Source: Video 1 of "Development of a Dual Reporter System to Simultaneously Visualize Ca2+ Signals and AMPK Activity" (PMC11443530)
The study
The authors build AMPK-SPARK, a fluorescent reporter of the energy-sensing kinase AMPK, and test it in living cultured cells under different stimuli. A later version also contains a calcium sensor; it is not the one used here.

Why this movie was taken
It tests the reporter under a strong combined stimulus. Live HEK293 cells express AMPK-SPARK, which carries EGFP (green). It is designed so that phosphorylation by AMPK gathers it into bright droplets, which phosphatases can dissolve; unclustered reporter gives diffuse fluorescence. Green brightness is not a calcium readout. During imaging, cells are perfused with glucose-free buffer containing ATP and BHQ, which mobilise calcium; later glucose is returned and these compounds are withdrawn. Switch times are not marked in the frames shown. Single panel, 60 frames; the printed clock runs from 00:00 to 29:30, read as min:s, so about 30 s per frame. Scale bar 10 µm.

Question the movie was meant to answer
Does the distribution of the reporter within individual cells change during the recording, and if so when, how, and in which cells?

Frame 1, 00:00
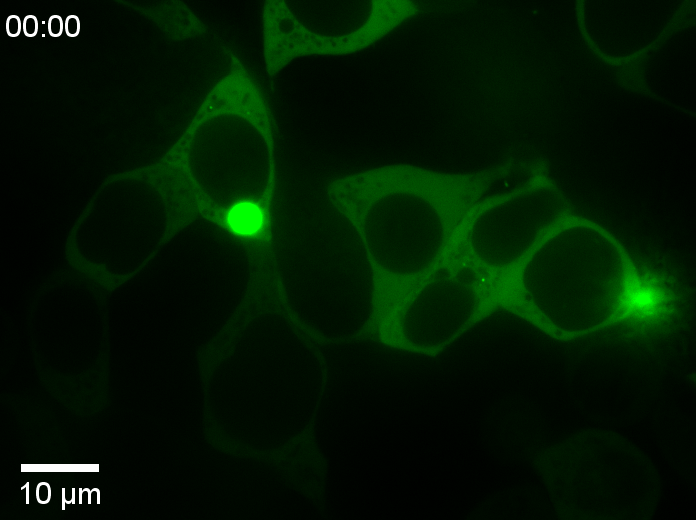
These HEK293 cells carry AMPK-SPARK, a cytosolic reporter that turns kinase activity into a change of location. When AMPK phosphorylates it, reporter molecules should bind one another multivalently and condense into droplets; phosphatases reverse this, so the pattern reflects the balance between the two. AMPK is known to respond to falling energy charge or glucose, and to calcium through the upstream kinase CaMKK2. The stimulus pushes both arms: glucose is removed, extracellular ATP acts on purinergic receptors to release stored calcium, and BHQ blocks the SERCA pumps that would take it back into the ER.

At this point most cells hold the reporter unclustered, as smooth cytoplasmic fluorescence that is largely excluded from nuclei and from small vesicles or other organelles, so little of it has condensed. Expression differs widely between cells, which matters because condensation depends on concentration as well as phosphorylation.

Two cells are exceptions. One already has a round body about 4–5 µm across beside its nucleus, and another has a fuzzy, radiating accumulation at its outer edge; a few tiny puncta dot other cytoplasm. The sphere could be a condensate from basal AMPK activity or from overexpression, and the irregular one perhaps an aggregate or debris. Whether they dissolve or persist will help tell. New droplets in the smooth cells would be the more informative response.

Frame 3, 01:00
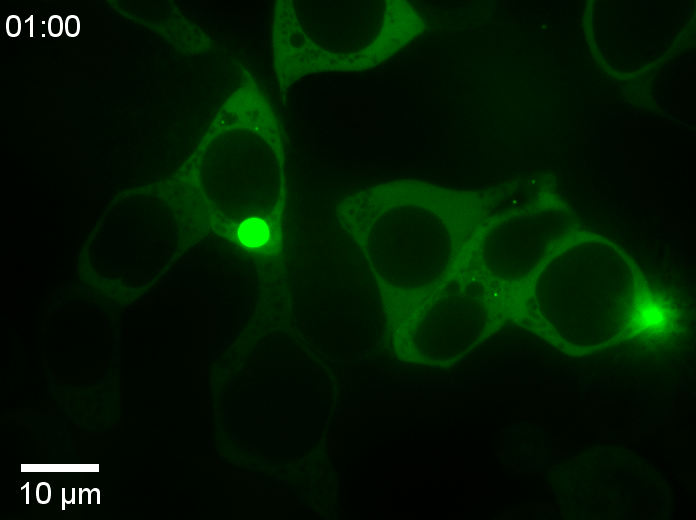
The reporter stays mostly unclustered through this first minute, so AMPK has not visibly shifted the balance toward condensation in any cell. The smooth cells keep even cytoplasmic fluorescence around dark nuclei and organelles, with no wave of new droplets. The few tiny puncta, including two above the nucleus of the sphere-bearing cell, become clearer or fainter from frame to frame; at least one of that pair was already faintly present, and a slight focus change could account for the rest.

The large sphere stays round and beside its nucleus. Its outline is slightly smaller, but the same focus change could explain this, so it is not yet evidence of phosphatase-driven dissolution. The radiating accumulation also persists.

Because the switch time is unmarked, this may still be baseline. If the stimulus has begun, the delay would be unsurprising: calcium release typically takes seconds, whereas AMPK activation and reporter condensation probably need minutes.

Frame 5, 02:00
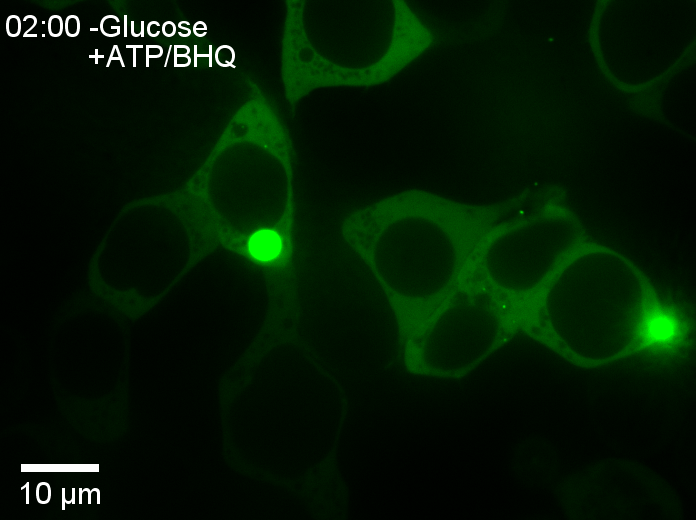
AMPK has not visibly driven new reporter condensation within the first 30 s or so of stimulation. The label "−Glucose +ATP/BHQ" first appears at 01:30, so the switches are marked after all, and the earlier frames were baseline. The sphere, the accumulation and the puncta therefore preceded the stimulus.

The smooth cells still hold diffuse cytoplasmic reporter. Scattered puncta brighten or fade individually without a consistent rise in number. Calcium release may already be under way, but this reporter cannot show it. CaMKK2 must still activate AMPK, and enough reporter must be phosphorylated to condense. Remaining cellular fuel probably also delays any fall in energy charge.

The sphere looks slightly larger again, which weakens the idea that it was dissolving. The peripheral accumulation now has a rounder, more compact core. A focus shift probably explains both changes, and the rounder core makes a condensate more plausible there than debris.

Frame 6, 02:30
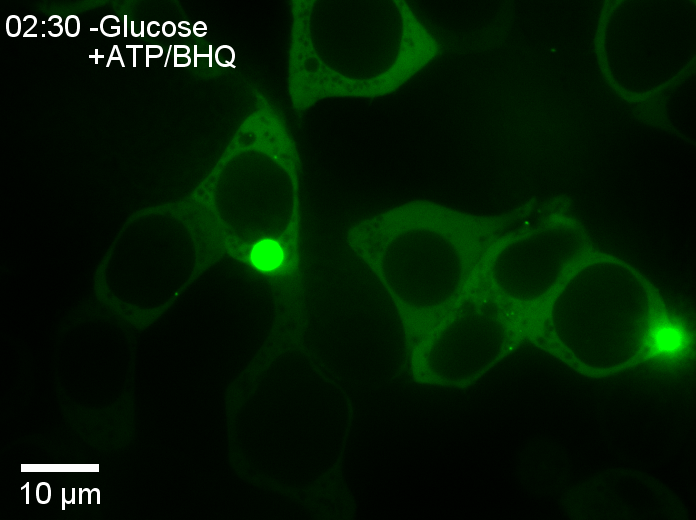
About a minute into the stimulus, AMPK activity has still not produced a clear wave of reporter condensation: the smooth cells keep diffuse cytoplasmic fluorescence with no obvious loss to droplets. A tiny punctum now sits at the edge of the cell beside the sphere-bearing one, where none was evident 30 s earlier, and a few faint puncta lie in the cytoplasm where the clustered cells meet. These could be the first small condensates, but others have dimmed, so the change is no larger than earlier flicker. The whole field has also shifted, and a slight focus change may have brought different puncta into view.

The sphere keeps its diameter, so it shows no measurable gain or loss of reporter. It sits roughly half a micrometre farther from its cell's edge, suggesting it can move within the cytoplasm, though cell tilt or refocusing could contribute. The peripheral accumulation persists. CaMKK2 signalling and energy stress may be building, but this reporter does not yet reveal either.

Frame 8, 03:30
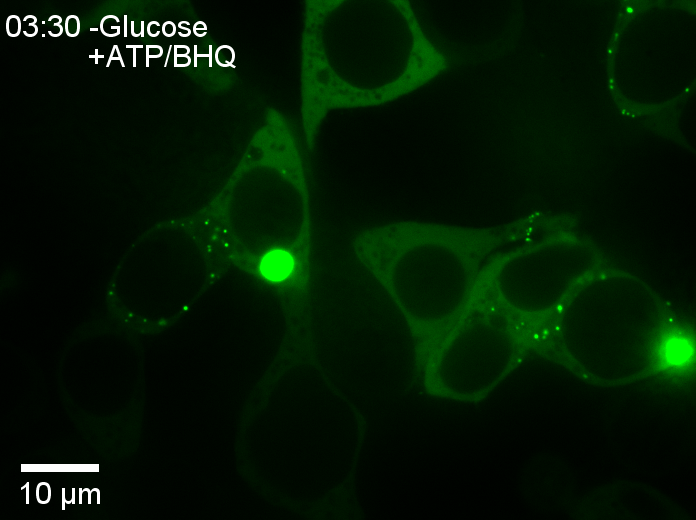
AMPK-SPARK now condenses abruptly in a subset of cells, about 90 s after the stimulus label appeared. By 03:00, many small droplets fill the neighbour beside the sphere-bearing cell (nearly 30 in focus), the partly visible cell at the field edge, and the cell with the peripheral accumulation. In that 30 s step, diffuse cytoplasm in the neighbour and the accumulation cell falls by roughly 10–15% while the upper cell's hardly changes, so reporter is being drawn from the soluble pool rather than puncta merely coming into focus. By 03:30 uncondensed cells are also about 10% dimmer, so part of the later dimming has a shared cause, perhaps focus or cell shape. Some droplets meanwhile become fewer and brighter, probably through fusion or growth at the expense of smaller ones.

This speed fits calcium–CaMKK2 activation of AMPK, although glucose removal may contribute. The triangular cell also gains a row of droplets at its tip but stays smooth elsewhere. The sphere-bearing and upper cells stay largely smooth, so reporter abundance alone does not decide the response; purinergic signalling, AMPK or phosphatase activity may differ. The sphere hardly changes.

The edge punctum at 02:30 persists in a responding cell, so it was probably an early condensate rather than flicker.

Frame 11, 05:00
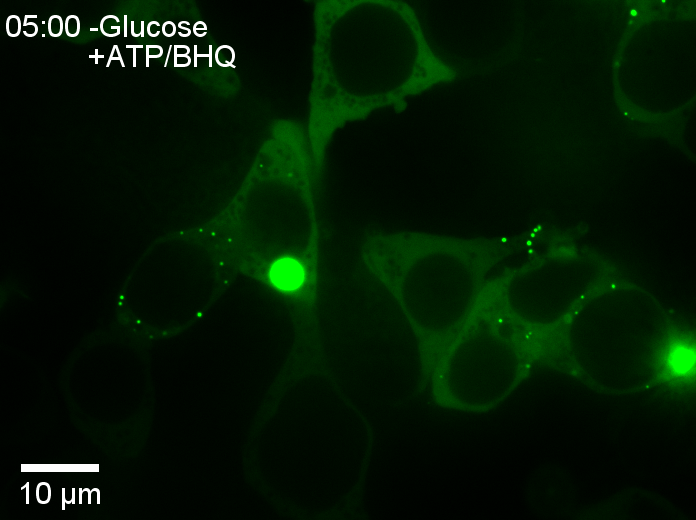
The responding HEK293 cells now coarsen their AMPK-SPARK droplets rather than add another large wave. In the cell beside the sphere-bearing one, the droplets in focus fall from about 23 at 03:30 to 12 by 05:00, and in the cell with the peripheral accumulation crowded small puncta likewise give way to fewer, well-separated droplets. In the cell at the field edge, two touching bodies at 04:30 are a single rounder one by 05:00, consistent with liquid-like fusion. Partial phosphatase reversal or droplets leaving focus could also lower the count.

A droplet grows from faint to bright at the margin of the triangular cell, near the brightening row at its tip. If both lie inside it, this cell is responding locally.

The strongly fluorescent upper cell remains uncondensed, yet its edge draws inward, turns scalloped and extrudes a small bleb by 04:30. A bleb also rises from the clustered cells, next to the triangular cell's droplet row, so this surface response is not confined to the uncondensed cell. Calcium-driven actomyosin contraction could explain both, hinting that the upper cell sensed the stimulus without enough net reporter phosphorylation; osmotic or metabolic stress is another possibility. The large sphere is essentially unchanged.

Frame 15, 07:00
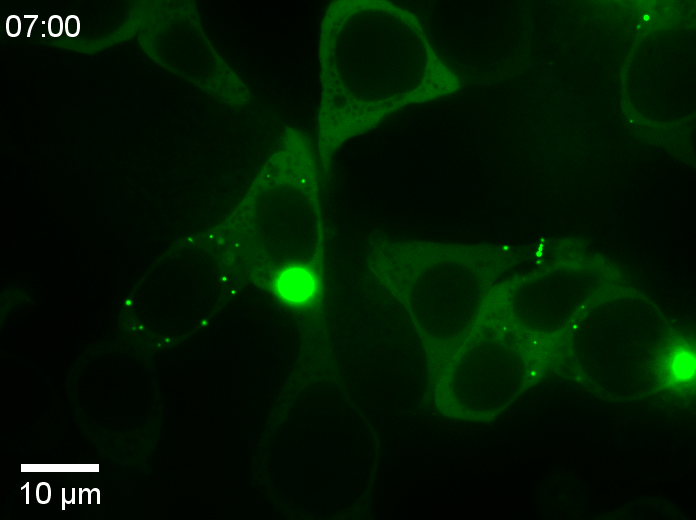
The AMPK-SPARK droplets keep coalescing in the responding cells and outlast the stimulus, whose label disappears by 06:30, presumably as glucose returns and ATP/BHQ are withdrawn. At the outer edge of the cell beside the sphere-bearing one, two separate droplets at 05:30 touch by 06:00 and form one brighter, round body by 06:30. This direct sequence strengthens the case for liquid-like fusion. The row at the triangular cell's tip also packs together, with some droplets now touching.

At 07:00 the droplets show no general dissolution. Calcium clearance, AMPK inactivation and phosphatase action probably take longer, and fresh solution may not yet have fully replaced the old. Individual droplets, including one above the sphere-bearing cell's nucleus, dim and brighten repeatedly, more consistent with focus than reversal.

The upper cell retracts its bleb and regains a smoother margin, starting before the label disappears. Its cortex is probably recovering independently of reporter condensation, which never became evident there. The large sphere appears slightly wider, but refocusing could explain this.

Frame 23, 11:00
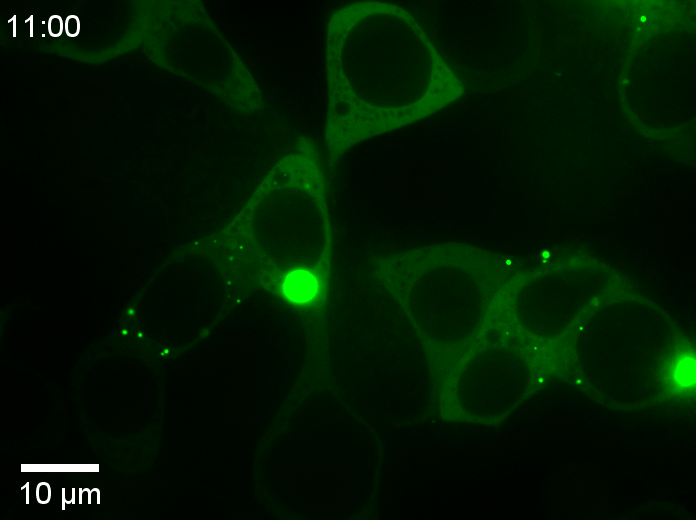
About four and a half minutes after the stimulus label disappeared, AMPK-SPARK condensates are still consolidating rather than clearing. The row at the triangular cell's tip shortens by 07:30 and by 08:30 has become one large round droplet with a small companion below. That pair then stays separate through 11:00, so fusion probably depends on chance contact and slows as neighbours are used up.

The cell beside the sphere-bearing one keeps bright droplets at its outer end, its droplet number holds near 12, and its cytoplasm remains dim, giving no clear sign of reporter returning to the soluble pool. Its droplets nearest the sphere look smaller by 11:00, but several brightened at 09:30, so focus explains this as well as dissolution does. Residual AMPK activity, slow phosphatases or slow release from dense droplets could sustain the pattern.

The upper cell, still uncondensed, fills out its formerly concave lower margin, suggesting continued cortical relaxation or respreading. The dark, reporter-excluding vacuole above the sphere-bearing cell's nucleus sharpens again by 08:30; it was already there in the first minutes and had only blurred, so it is a lasting organelle, perhaps an endosome, and not one that swelled after the stimulus. The sphere persists.

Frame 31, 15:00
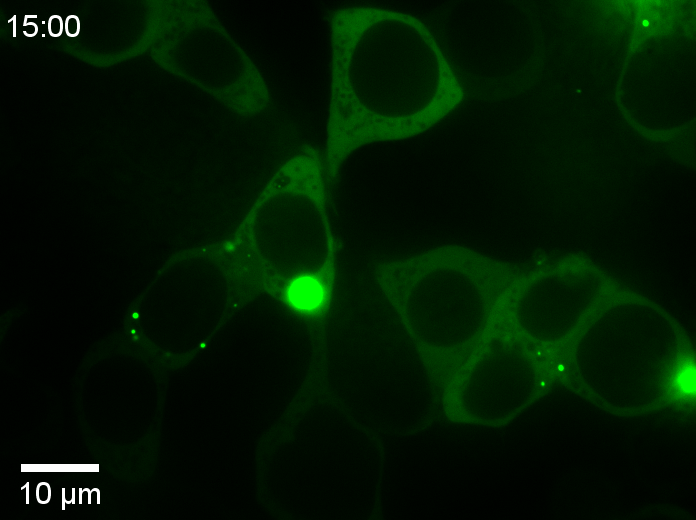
AMPK-SPARK condensates now begin to thin out, roughly 5–8 minutes after the stimulus label disappeared, suggesting that phosphatases are starting to outpace AMPK. The droplet at the triangular cell's margin shrinks from 12:30 and is no longer evident by 14:30. The large one at its tip stays bright to 12:00, then dims to a faint ring by 13:00–14:00 while its small companion stays sharp for longer; it may be dissolving or drifting out of focus. The small droplet above the sphere-bearing cell's nucleus is also gone by 13:00.

The neighbour of the sphere-bearing cell has only faint puncta left across much of the side facing it, yet a larger droplet sharpens at its corner by 14:30 and several remain at its outer end, so clearance is incomplete. Its cytoplasm is just starting to brighten, by perhaps 10–30% since 11:30 depending on the region, whereas the upper cell gains only a few percent. That fits the first return of reporter to the soluble pool.

A bright droplet appears by 13:30 where the clustered cells meet and persists, perhaps by fusion or by moving into focus; a blurred disc lay there at 12:00. Refocusing could therefore account for some losses too.

The sphere persists, so it probably exchanges reporter slowly or is less dependent on phosphorylation. Tiny puncta shift within its cell's vacuole, possibly reporter taken up for degradation.

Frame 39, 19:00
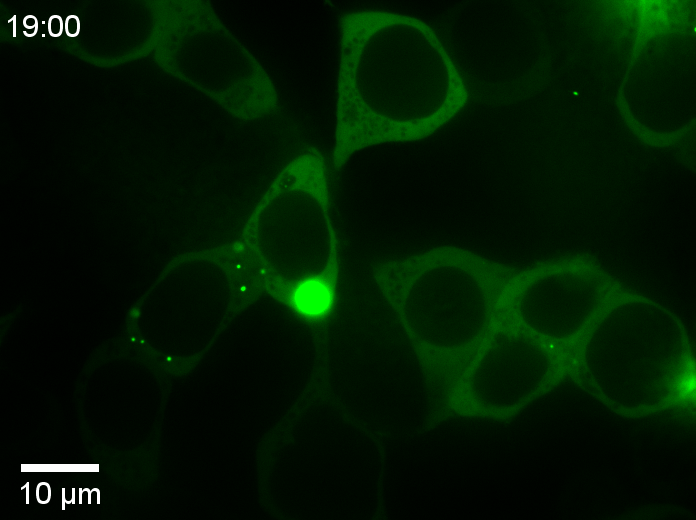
AMPK-SPARK is returning to the soluble pool, although droplets clear slowly and incompletely about twelve and a half minutes after the stimulus label disappeared. Diffuse cytoplasm at the outer end of the sphere-bearing cell's neighbour is back near its pre-stimulus level, and that of the cell with the peripheral accumulation has risen most of the way. The never-condensed upper cell brightens only slightly, so the larger rise in responders probably reports phosphatase-driven release from droplets.

The droplets agree, with about seven in focus in that neighbour against ten at 15:00. Focus still confuses individual ones: from 17:00 droplets reappear on the side facing the sphere, and three stand out there by 19:00, while the large outer droplet blurs and small ones near it sharpen. Surviving droplets are more likely drifting through the focal plane than condensing anew. Where the clustered cells meet, the bright droplet persists through 17:30 but only small, dim puncta are there at 18:30 and 19:00, through dissolution or loss of focus.

The peripheral accumulation loses its compact core and looks fuzzy, as it goes out of focus and partly out of the field. The sphere is unchanged. In the still uncondensed upper cell, a vacuole sharpens by 16:30 and fades by 18:30, suggesting organelle movement or a focus change.

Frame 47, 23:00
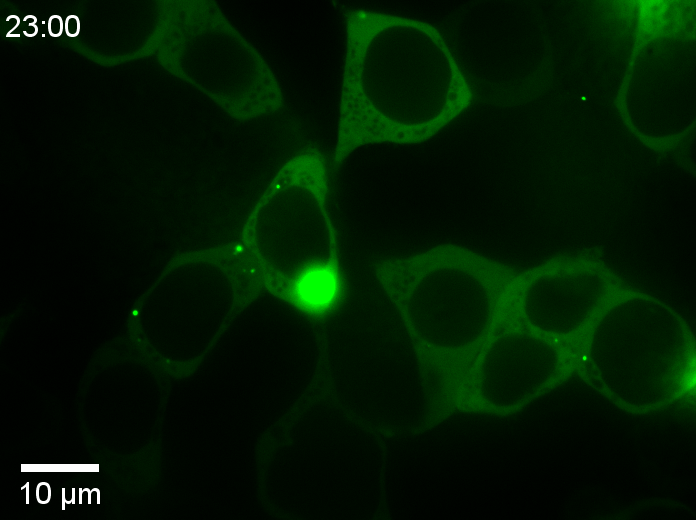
AMPK-SPARK keeps refilling the soluble pool of the responding cells, about sixteen and a half minutes after the stimulus label disappeared, while a residue of droplets stays put. Diffuse cytoplasm in the cell with the peripheral accumulation has now climbed to about its level just before condensation, and that in the neighbour of the sphere-bearing cell holds near its own starting level. The upper cell's brightness is flat over the same four minutes, so this is not a general brightening.

In that neighbour, droplet number hardly falls further, at about six in focus. The blurred discs at its outer edge and its corner sharpen into compact droplets while three inner ones fade, and the corner droplet blurs at 21:30 before returning. These are long-lived condensates crossing the focal plane. A bright droplet between the clustered cells likewise returns at 21:00, is missing at 22:30 and is present at 23:00, so its absence at 19:00 need not have been dissolution. Phosphatases have probably released most of the reporter, leaving a few large droplets that dissolve slowly.

In the sphere-bearing cell, the vacuole with its shifting puncta gives way to a single punctum by the nucleus, perhaps through clumping or movement out of focus. The sphere persists; its wider halo is probably defocus. The upper cell's cytoplasm stays uncondensed, apart from a small spot at its upper corner.

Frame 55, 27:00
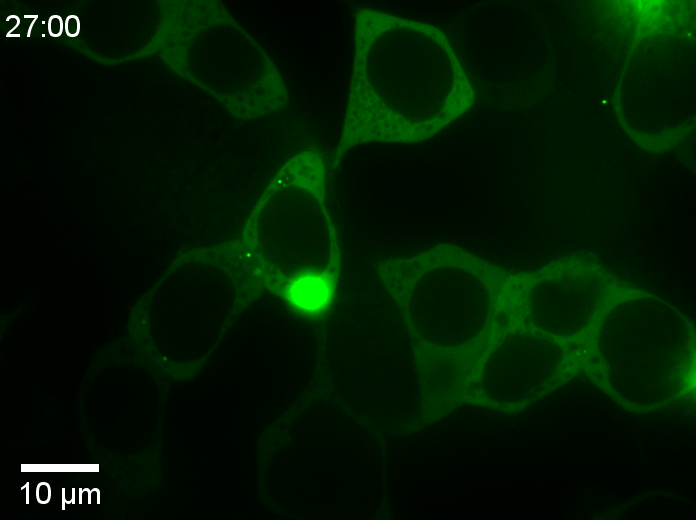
Twenty and a half minutes after the stimulus label disappeared, the responding cells show fewer bright AMPK-SPARK droplets in focus while their diffuse cytoplasm stands at about its pre-stimulus brightness. Together these support slow phosphatase-driven dissolution better than droplet loss alone would. In the neighbour of the sphere-bearing cell, the outer droplet blurs at 24:00, returns at 24:30, then fades from 25:00 and leaves only faint traces by 27:00. The large corner droplet is sharp at 25:00 and absent at 25:30; smaller ones are there from 26:00–26:30, so some material is still crossing the focal plane. The droplet between the clustered cells lasts to 25:30, then gives way to tiny puncta.

The sphere-bearing cell's vacuole and several puncta return from 25:00, making defocus likelier than the clumping I suggested at 23:00. Its sphere persists, slightly flattened by 27:00 (about 1.2 times longer than wide), perhaps through deformation or a different optical section. The upper cell remains uncondensed; its corner spot is lost from view after 24:00, while its lower tip narrows into a thin process, probably through cortical remodelling.

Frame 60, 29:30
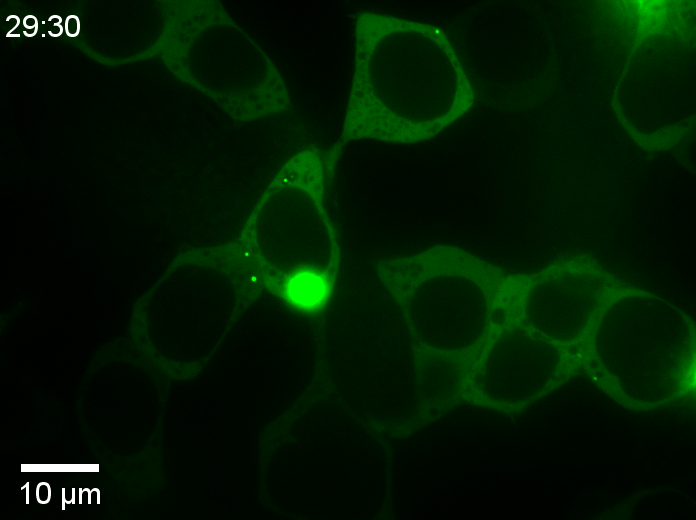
By the end, 23 minutes after the stimulus label disappeared, the responding HEK293 cells have largely returned AMPK-SPARK to the cytosol and hold only a few small condensates in focus. In the neighbour of the sphere-bearing cell, nearly 30 droplets at 03:00 have become two. The last faint traces at its outer end fade, while the two on its near side blur together at 28:30 and return sharp by 29:00, so they are survivors crossing the focal plane. Its cytoplasm is as bright as before the stimulus, so reversal is real, though slow and not quite complete. Bleaching has been slight, since the never-condensed upper cell ends within about 5% of its starting brightness.

The sphere stays a little oval, only slightly rounder than at 27:00, so whether the change is optical or real is open. Present before, during and after the stimulus, it did not track the AMPK response. From 28:00 a bright spot sits at the upper cell's opposite shoulder, about 9 µm from where the corner spot was last seen at 24:00. It may be another body or the same one moved while out of focus; the surrounding cytoplasm stays diffuse. The cell's thin process thickens alongside the sphere-bearing cell's tip, perhaps through adhesion.

Overall, only a subset of cells condensed reporter, fast in onset and slow in reversal.

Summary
AMPK-SPARK reports the balance between AMPK and phosphatases: phosphorylated reporter should condense through multivalent binding, and dephosphorylated reporter should return to the cytosol. At baseline (00:00–01:00), most HEK293 cells hold it diffusely. The glucose-free ATP/BHQ label appears at 01:30. By 03:00 a subset of cells abruptly fills with small droplets while their diffuse cytoplasm dims. The speed fits calcium–CaMKK2 activation, which can work independently of AMP (PMC13161187), though the combined stimulus cannot separate this from energy stress. Droplets then coarsen, with apparent fusions around 05:00 and 06:00–06:30. The label is gone by 06:30, but condensates persist and consolidate until about 11:00, then become sparser, with repeated focus changes obscuring individual losses.

The soluble pool refills. Cytoplasm in the sphere-bearing cell's neighbour and in the cell with the peripheral accumulation is dimmest around 07:00–11:30, starts to brighten by about 14:30, and stands near its pre-stimulus level by 19:00 and 23:00 respectively. Uncondensed cells dip and recover too, but by less (about 15% in the upper cell), so part of the change is shared and the rest probably reports condensation and release. A few droplets remain. The large sphere persists throughout.

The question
Yes, reporter distribution changes within individual cells, but only some. The sphere-bearing cell's neighbour, the partly visible field-edge cell and the cell with the peripheral accumulation go from diffuse to droplet-filled between 02:30 and 03:00, then coarsen through 07:00. In the neighbour, droplets in focus go from nearly 30 at 03:00 to about 12 by 05:00, stay near that number to 11:00, and fall to two by 29:30. The triangular cell may respond locally at its tip. The upper cell stays essentially diffuse, and the sphere-bearing cell largely so. Reversal begins around 12:00–15:00 and is nearly, but not quite, complete at 29:30.

The movie answers onset clearly (02:30, 03:00, 03:30) and reversal well for the soluble pool (11:00 versus 19:00 and 29:30), less well for single droplets because focus changes confuse them. It cannot identify which stimulus acted or prove AMPK dependence without an inhibitor or phosphosite-mutant reporter.

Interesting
1. The strongly fluorescent upper cell stays diffuse while its dimmer neighbours condense. High expression itself is unlikely to block condensation, because in the paper's other recording with this protocol the brightest cells fill with droplets. Purinergic receptors, CaMKK2 or phosphatase activity may set each cell's threshold. I am confident of the difference, not the cause. Imaging calcium alongside the reporter, then adding a direct AMPK activator, would show whether signalling fails before or after calcium.

2. The large sphere predates the stimulus and neither tracks the response nor clears. It could be a gel-like condensate or an aggregate independent of phosphorylation. Its persistence is clear; its nature is uncertain. Photobleaching recovery, compared with induced droplets and repeated with a phosphosite mutant, would test reporter exchange and phosphorylation dependence.

3. The upper cell scallops and blebs by 04:30, then begins to smooth before the label disappears, without condensing its reporter. The clustered cells bleb at the same time, so the surface response and condensation seem to be separable. Calcium-driven actomyosin contraction could explain this, so the upper cell may have received the signal. The shape change is fairly clear, but its cause is a guess, and osmotic or metabolic stress remains possible. Calcium chelation, ROCK inhibition and separate glucose-removal and ATP/BHQ controls would distinguish these.

